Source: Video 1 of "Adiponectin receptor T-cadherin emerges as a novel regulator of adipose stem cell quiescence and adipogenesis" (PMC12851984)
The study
The authors use mesenchymal stem/stromal cells (MSCs) from human subcutaneous fat to ask what T-cadherin, a receptor for adiponectin and LDL, does in these cells. They use single-cell RNA sequencing, lentiviral overexpression and live imaging.

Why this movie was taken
It appears to belong to the long-term tracking of individual cells in adipogenic medium (dexamethasone, IBMX, insulin; changed every 3 days). A few percent of cells were transduced with T-cadherin–mKate or control mKate virus; untransduced neighbours served as internal controls. The file has no caption, so which culture is shown is unsure. The frames seen are greyscale and look like phase contrast, one panel, stitched from tiles (brightness steps at tile edges); no mKate or Nile Red colour is visible in them. 59 frames; the printed clock runs from 0 d to 11 d, roughly 4.5 h per frame if evenly spaced. Whether 0 d is the moment of induction is not stated. The scale bar has no printed value (100 µm in the related figure).

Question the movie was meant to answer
How do individual MSCs change in shape, number and contents over days in culture, and do cells differ from one another?

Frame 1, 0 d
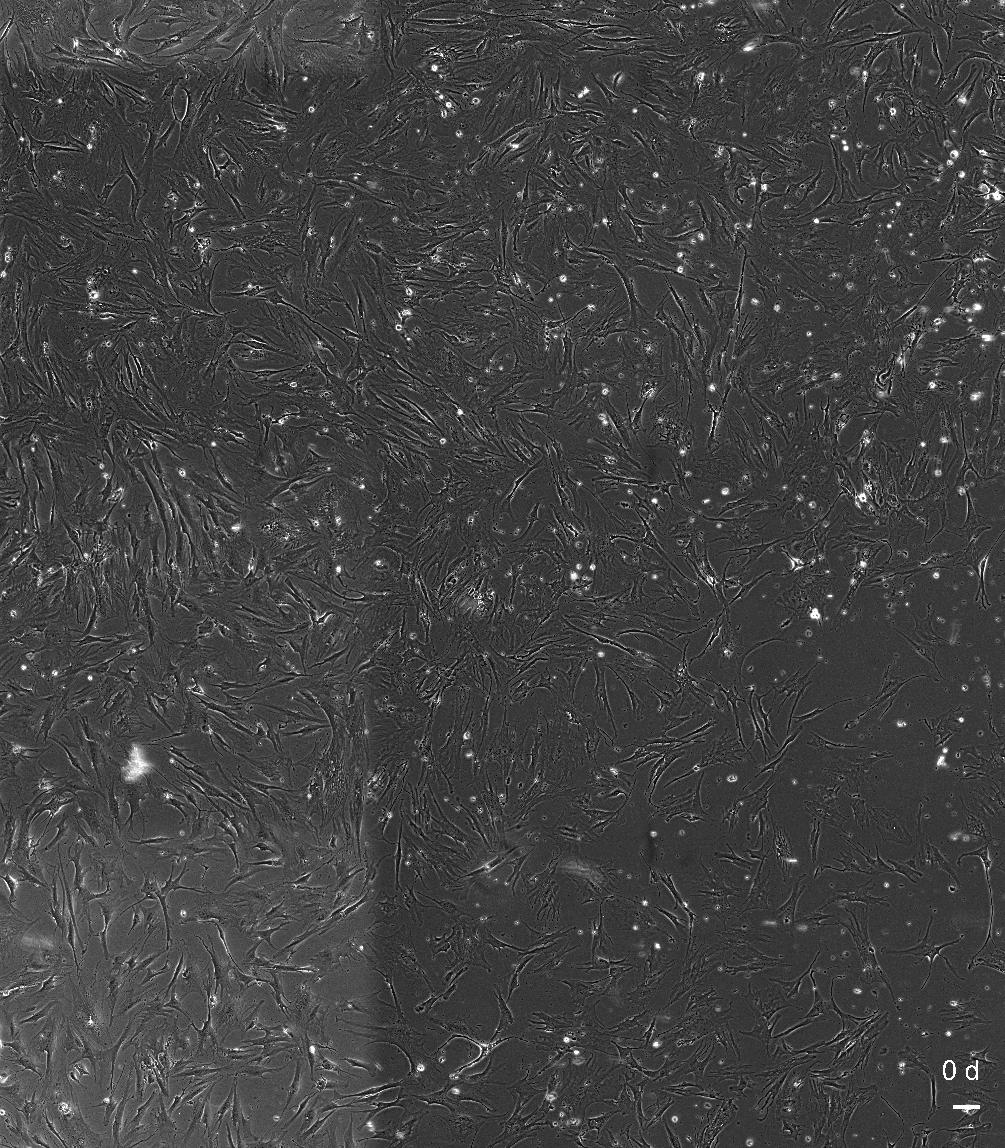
These are stromal cells from human subcutaneous fat, a mixed population that in the body includes adipocyte precursors. In culture they crawl and divide as fibroblast-like spindles, held out by actin stress fibres and focal adhesions. If this is the adipogenic culture, dexamethasone acts through the glucocorticoid receptor, IBMX raises cAMP by blocking phosphodiesterases, and insulin promotes glucose uptake and lipid synthesis. In other work these signals induce C/EBPβ and C/EBPδ, then PPARγ and C/EBPα, and committed cells round up and fill with refractile lipid droplets. T-cadherin, a GPI-anchored receptor without a cytoplasmic domain, binds adiponectin and LDL. The experiment asks whether it alters this course in individual cells, but no reporter is visible here to identify transduced ones.

At 0 d most cells still look undifferentiated: they are thin and elongated, and neighbours align into local streams where they are crowded. Toward the lower right they are sparser, with open substrate left to spread or divide into. The population is already uneven, with slender spindles, broader branched cells and a few granular ones whose contents could be vesicles or early lipid. Scattered round, phase-bright bodies are probably loosely attached, dying or mitotic cells; one frame cannot separate these.

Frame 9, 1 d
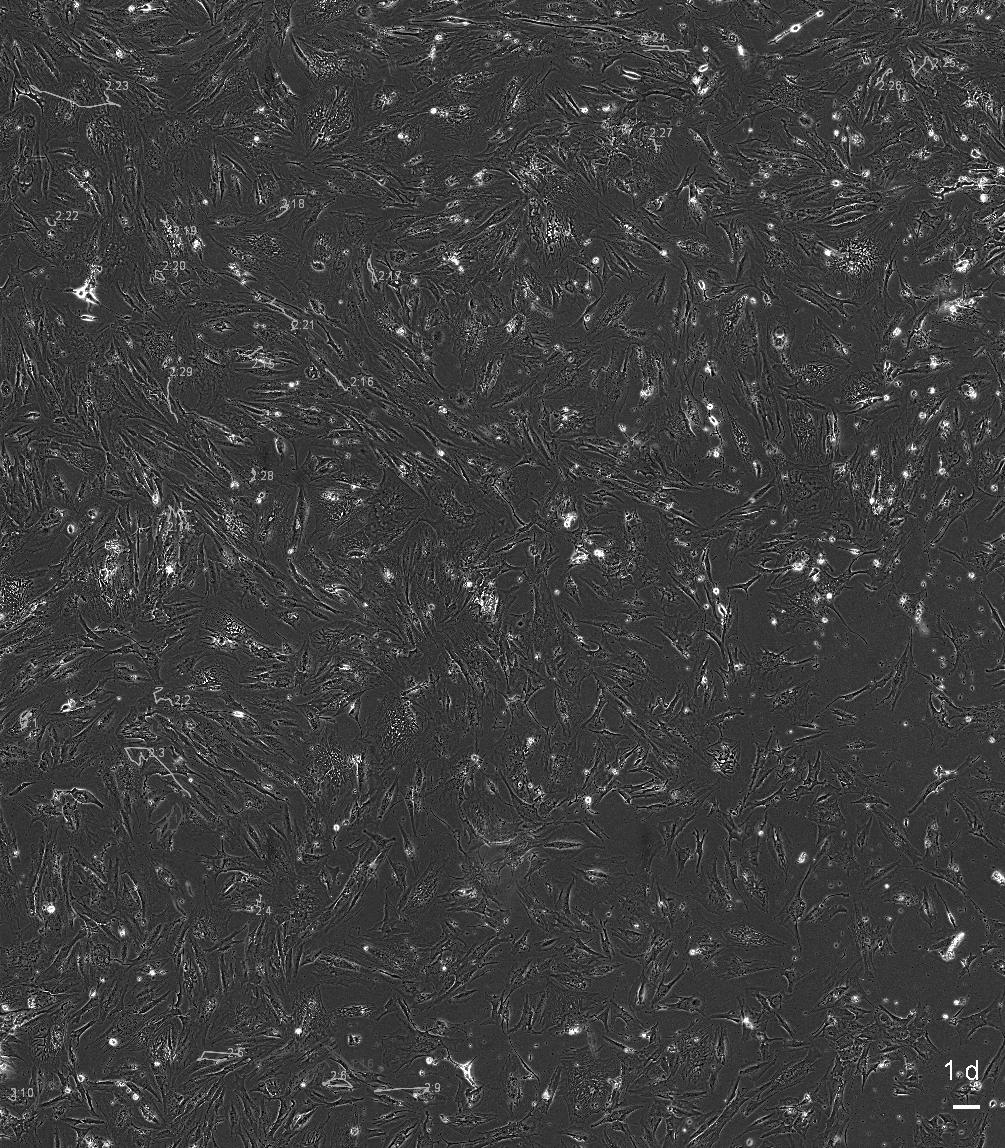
Within the first day, a pulse of stromal cells rounds up and goes, most likely to divide. Many cells become round and phase-bright, some as close pairs, at a peak about half a day in, and most are gone from those sites a frame or two later. Round bodies seen in only one frame number about 35 at the peak and fewer than ten soon after, so this is one short wave. Pairs that settle back into the layer fit mitosis better than death, although drifting loose bodies are probably part of the count. In mouse preadipocyte lines, induction triggers mitotic clonal expansion, but human marrow stromal cells differentiated without it (PMC2881898), so this could equally be ordinary proliferation.

As the pulse ends, some cells shift from plain spindles towards broader bodies packed with refractile granules, while neighbours beside them stay slender. The granular cells become more obvious late in the interval, scattered singly or in small patches, so cells in the same medium are responding unequally. The granules are probably early lipid droplets, if this is the adipogenic culture, but phase contrast cannot distinguish these from vacuoles or other vesicles. The tracked cells follow short, often bent paths, a few of them longer, indicating mostly local crawling.

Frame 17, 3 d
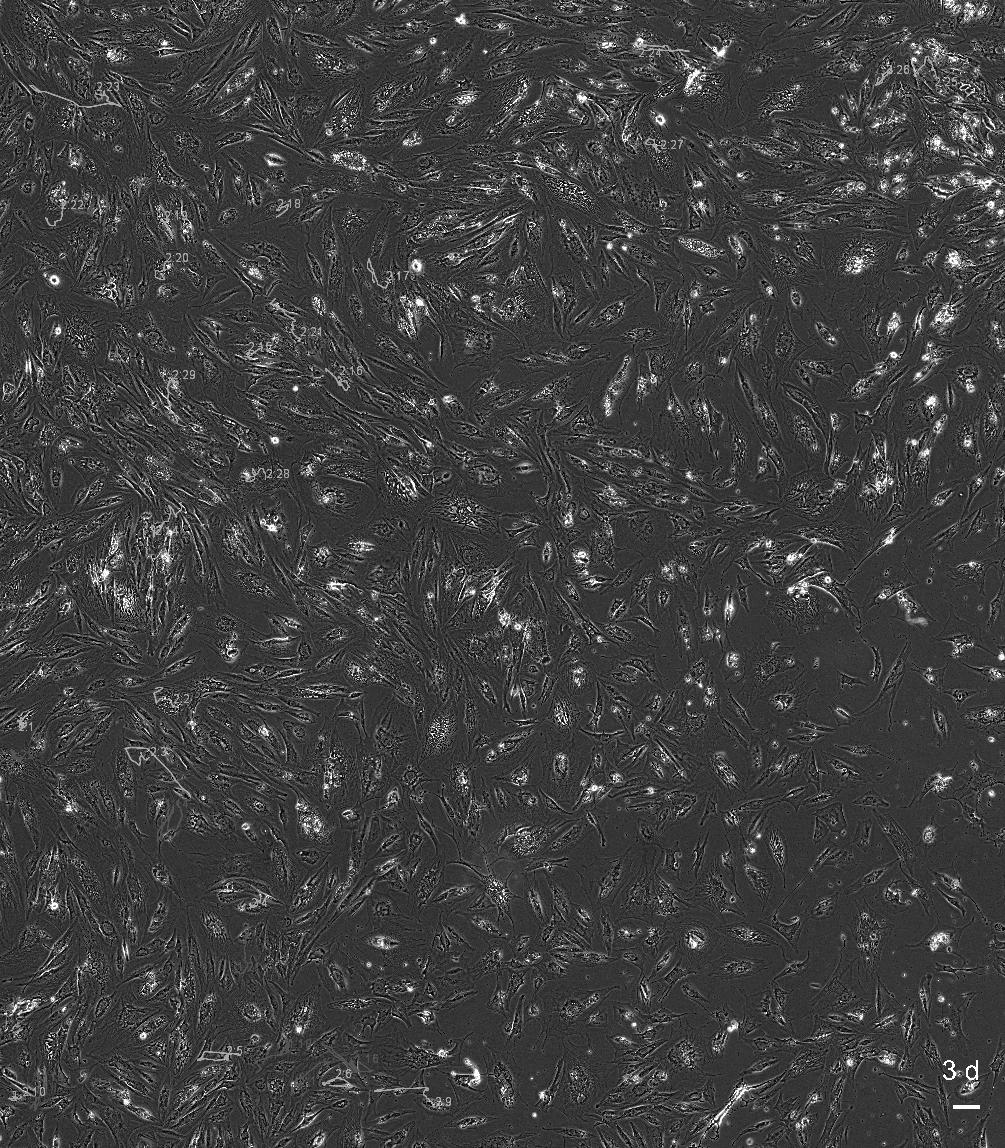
Many cells are now giving up the spindle form, drawing in their long processes to become shorter ovals filled with refractile granules. The change builds gradually and is clear across much of the field by about 2 d. One broad, granular cell in the upper right stays in place but contracts into a compact, bright body, so at least some cells are remodelling rather than being replaced. This fits early adipogenesis: in other work, loss of stress fibres lets cells round up and keeps the coactivator MRTF-A from acting in the nucleus, which raises PPARγ activity, and in human fat stem cells blocking MRTF-A raised perilipin and enlarged lipid droplets (PMC7527895). Stress-induced retraction or vacuolation could look similar.

The response remains uneven: spindles persist in the crowded streams on the left, while bright, compact cells cluster at the upper right. Loose round bodies fall to roughly half over about a day. The fall is gradual and the dish shows no sign of being disturbed, so they probably reattach, break up or drift away rather than being washed off. Cells have moved or divided into part of the sparse lower-right ground, but gaps remain.

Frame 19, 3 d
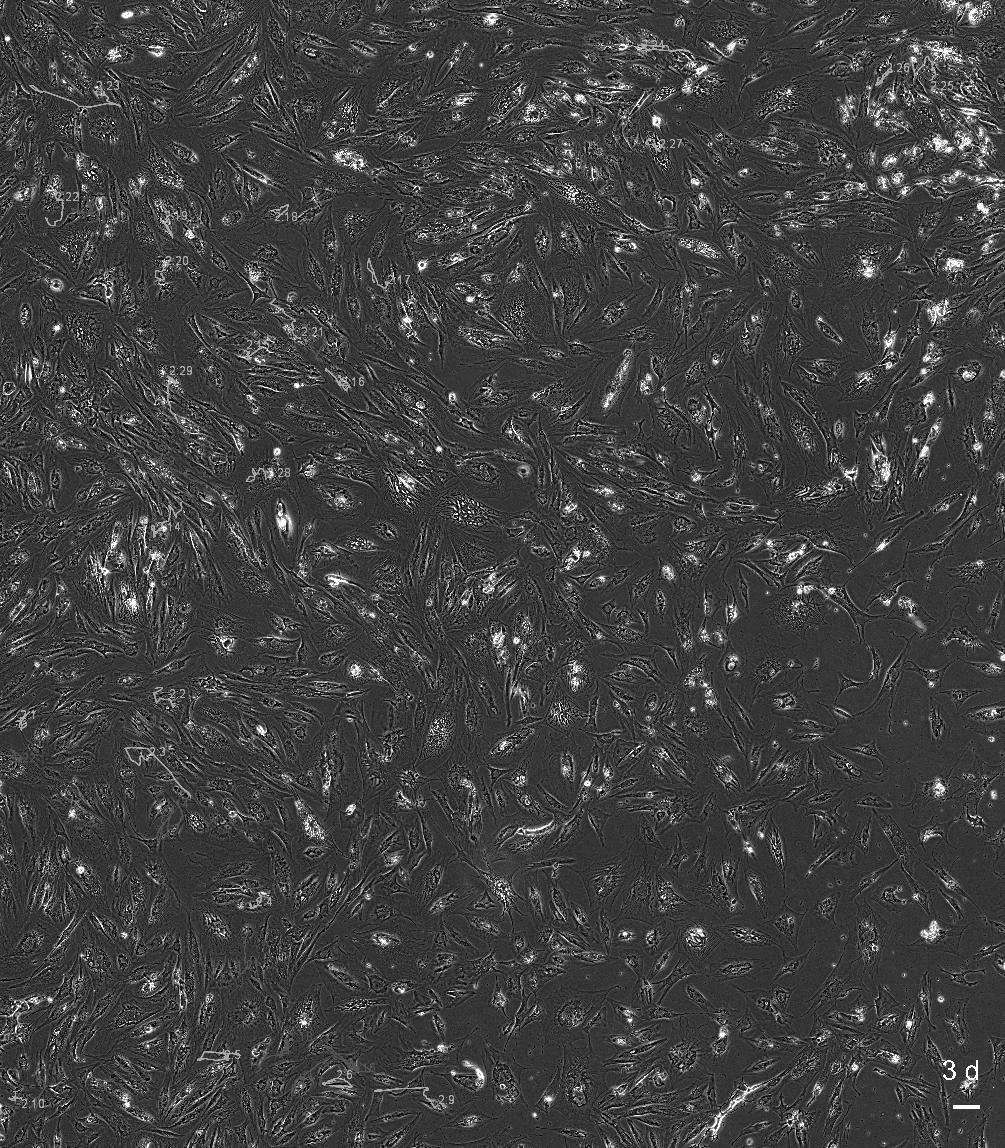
The stromal cells remain in the mixed state reached by early day 3, and over these few hours they mainly reshape rather than move through clear new stages. In the right-hand part of the field, one broad, granular cell narrows into an elongated body, while a compact, bright one nearby seems to regain a flat, granular margin around its bright centre. Rounding at this stage is therefore not always a one-way step: actomyosin contraction and adhesion turnover probably still let cells retract and respread, so the earlier contraction is weaker evidence of commitment than I suggested.

The granules are more stable than the outlines. Two elongated, granule-filled cells nearby keep both their contents and their places, as expected of stored lipid, though long-lived vesicles would also persist. At the upper right, bright cells draw into a tighter patch, possibly by local contraction. Spindles persist in the streams, and the sparse area stays open.

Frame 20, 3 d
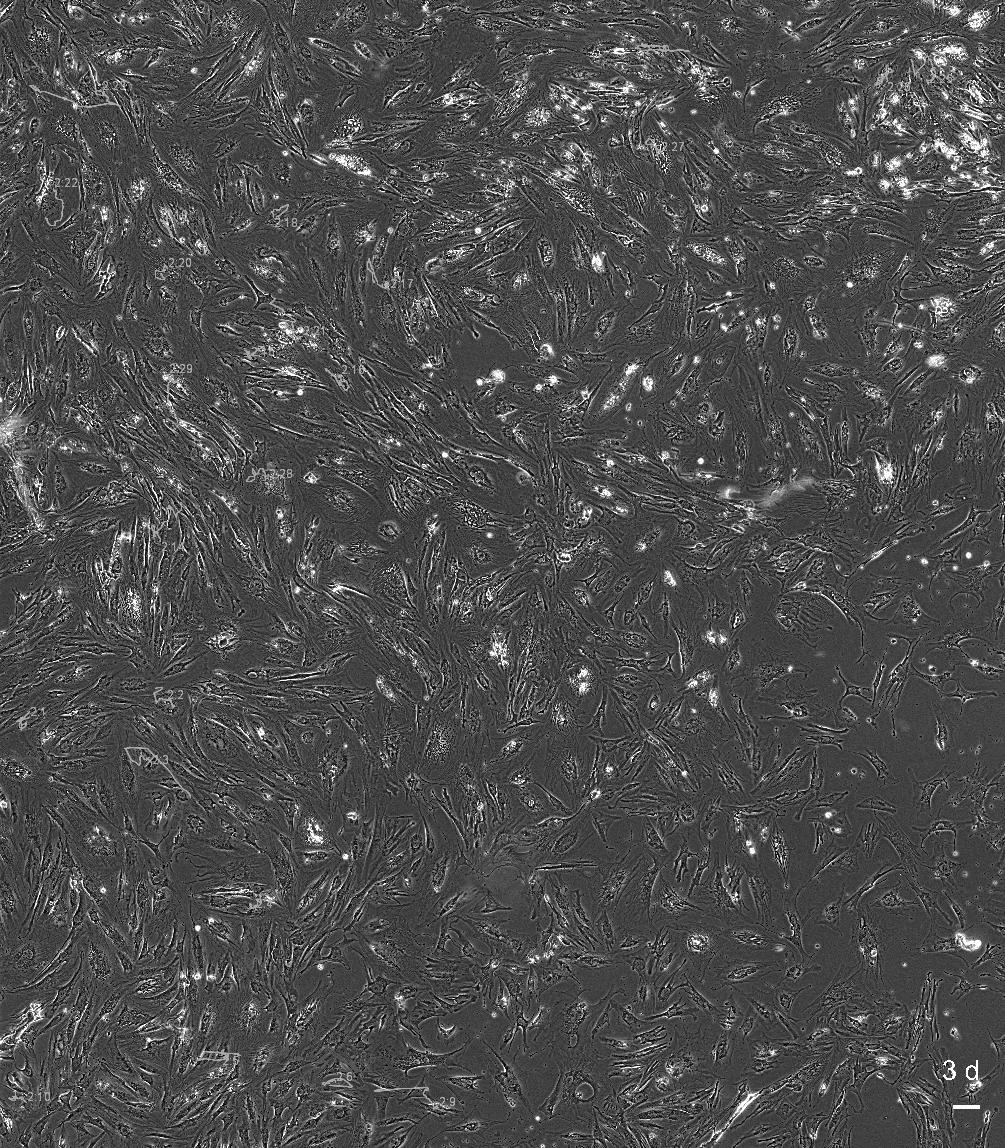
Many stromal cells recover a slender, stretched form late on day 3, so the earlier shortening was, for much of this population, reversible. Left of centre, neighbours now lie as longer, more closely aligned spindles, and local alignment jumps within one frame across the field. The broad cell at upper right that had contracted into a bright ball lies flat again, its granules spread thin. The cells are probably rebuilding adhesions and actomyosin tension, with crowding steering them into shared directions. Many look less granular, perhaps because flattening disperses the granules, though a new focus could also hide some.

The culture was almost certainly handled just before this. The whole field steps sideways by a fraction of a cell length, the background brightens, loose round bodies are redistributed, and new out-of-focus fibres appear. That fits the dish being taken out for its three-day medium change, so fresh serum or relief from spent medium could have promoted the spreading. The exchange itself is not seen.

A minority behaves differently. Several elongated cells in the upper half stay packed with refractile granules, and the upper-right patch remains compact and bright. Persistence through this respreading makes these better candidates for lipid-storing cells than rounding alone did. At the lower right, thin, branched cells still border open substrate.

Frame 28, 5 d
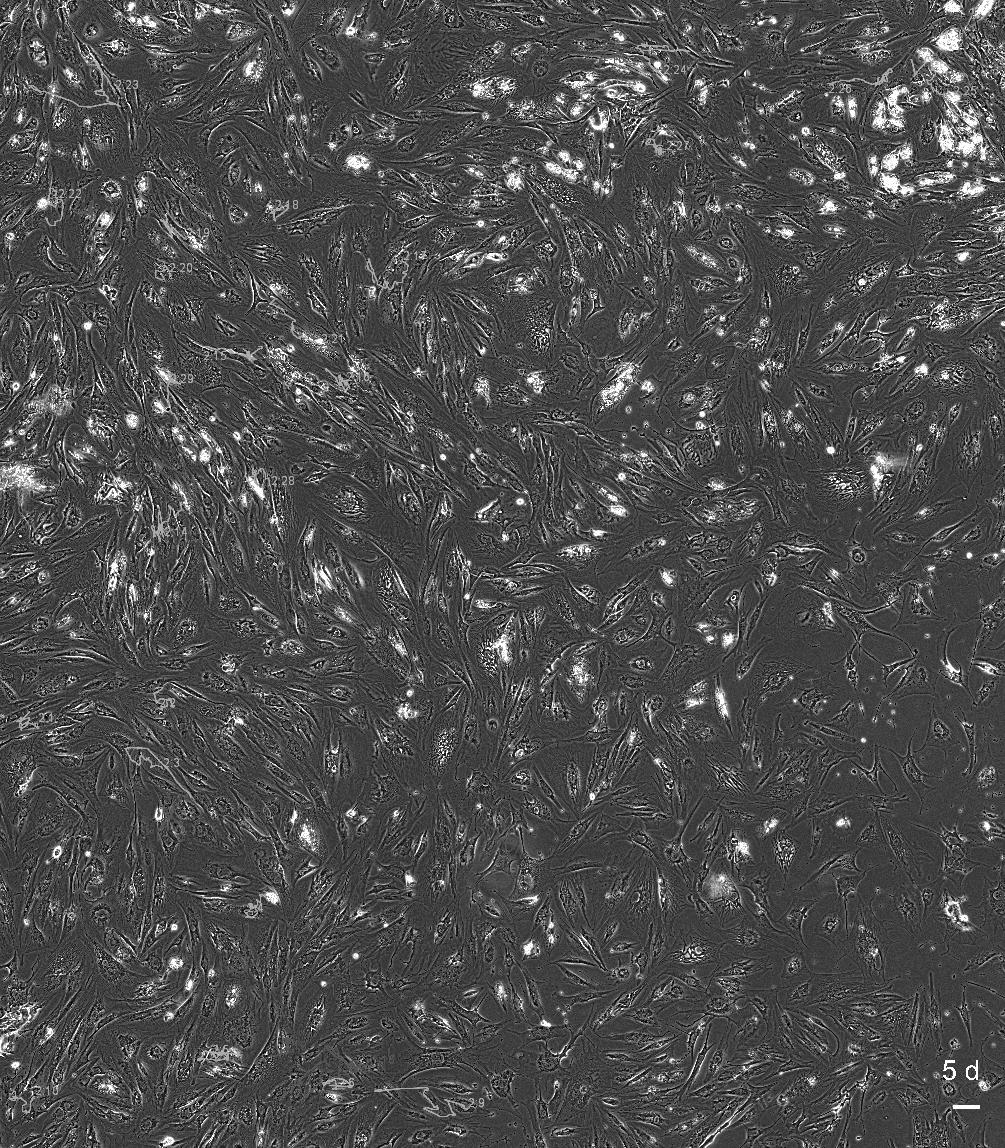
A minority of the stromal cells now appears to enter sustained lipid loading, while most neighbours remain spindles. The long granular cell right of centre keeps its place yet becomes fuller and brighter through days 4 and 5, which supports my view that cells granular through the respreading were the best candidates. Probably PPARγ and C/EBPα now drive fatty-acid uptake and triglyceride synthesis, with insulin supplying substrate, and perilipin-coated droplets enlarge and scatter more light. Cell thickening would also brighten phase contrast, so lipid stain would be needed to confirm this.

Granules alone do not predict the outcome: a broad, granular cell just below centre stays flat and only modestly bright over the same period.

At the upper right, bright cells draw into dense clumps with gaps opening between them, probably through contraction and weakened substrate adhesion. More bright cells also appear within the left-hand stream, so crowding does not prevent the change. Clustering could reflect shared ancestry or local signals. The lower right stays sparse.

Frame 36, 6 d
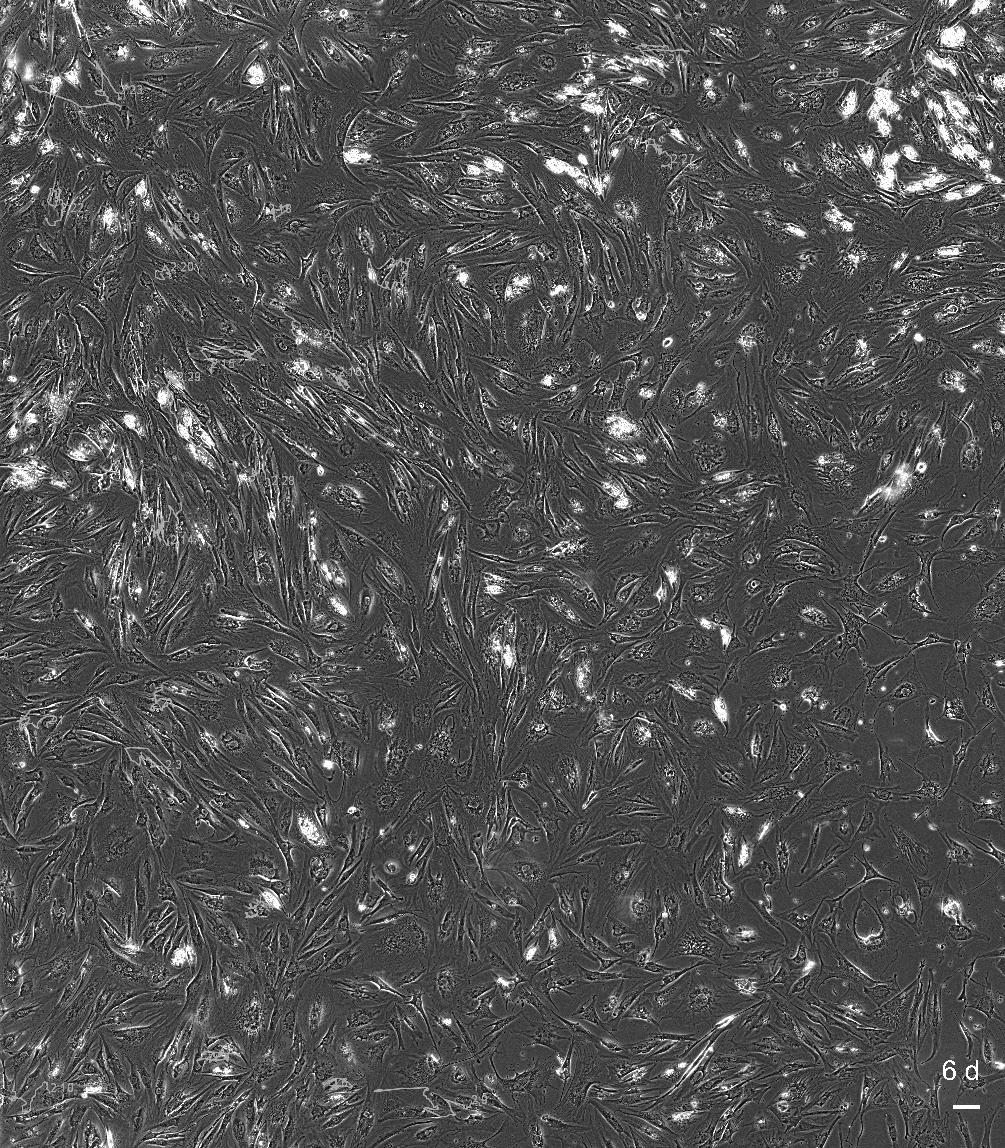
The lipid-loading candidates now split from the rest of the population more clearly: a bright minority mostly holds its compact form while many neighbours stretch back into spindles. The long granular cell right of centre pulls in its long axis within roughly half a day, gathering toward its lower end, and after briefly showing a flat granular margin becomes a dense, bright body. Loss of stress fibres and adhesions around a growing droplet load would probably produce this, though a sick cell retracting could look alike.

Dense, bright cells also accumulate in the left-hand stream and persist in the upper-right clumps, and fewer appear elsewhere, so conversion is densest in the upper half rather than uniform.

The spindles begin to align better after 5 d and then sharpen abruptly at the last frame, as they did late on day 3. Again the whole field steps and the background brightens between two frames, and a loose fibre has shifted at the right, so the dish was very probably handled. The spacing from the first such step is close to three days, which fits the feeding schedule and the idea that fresh medium drives respreading, although the exchange itself is not seen. Most bright cells keep their form through this, while some in the left-hand stream flatten a little. Cells now occupy much more of the lower right, with smaller gaps between branched neighbours.

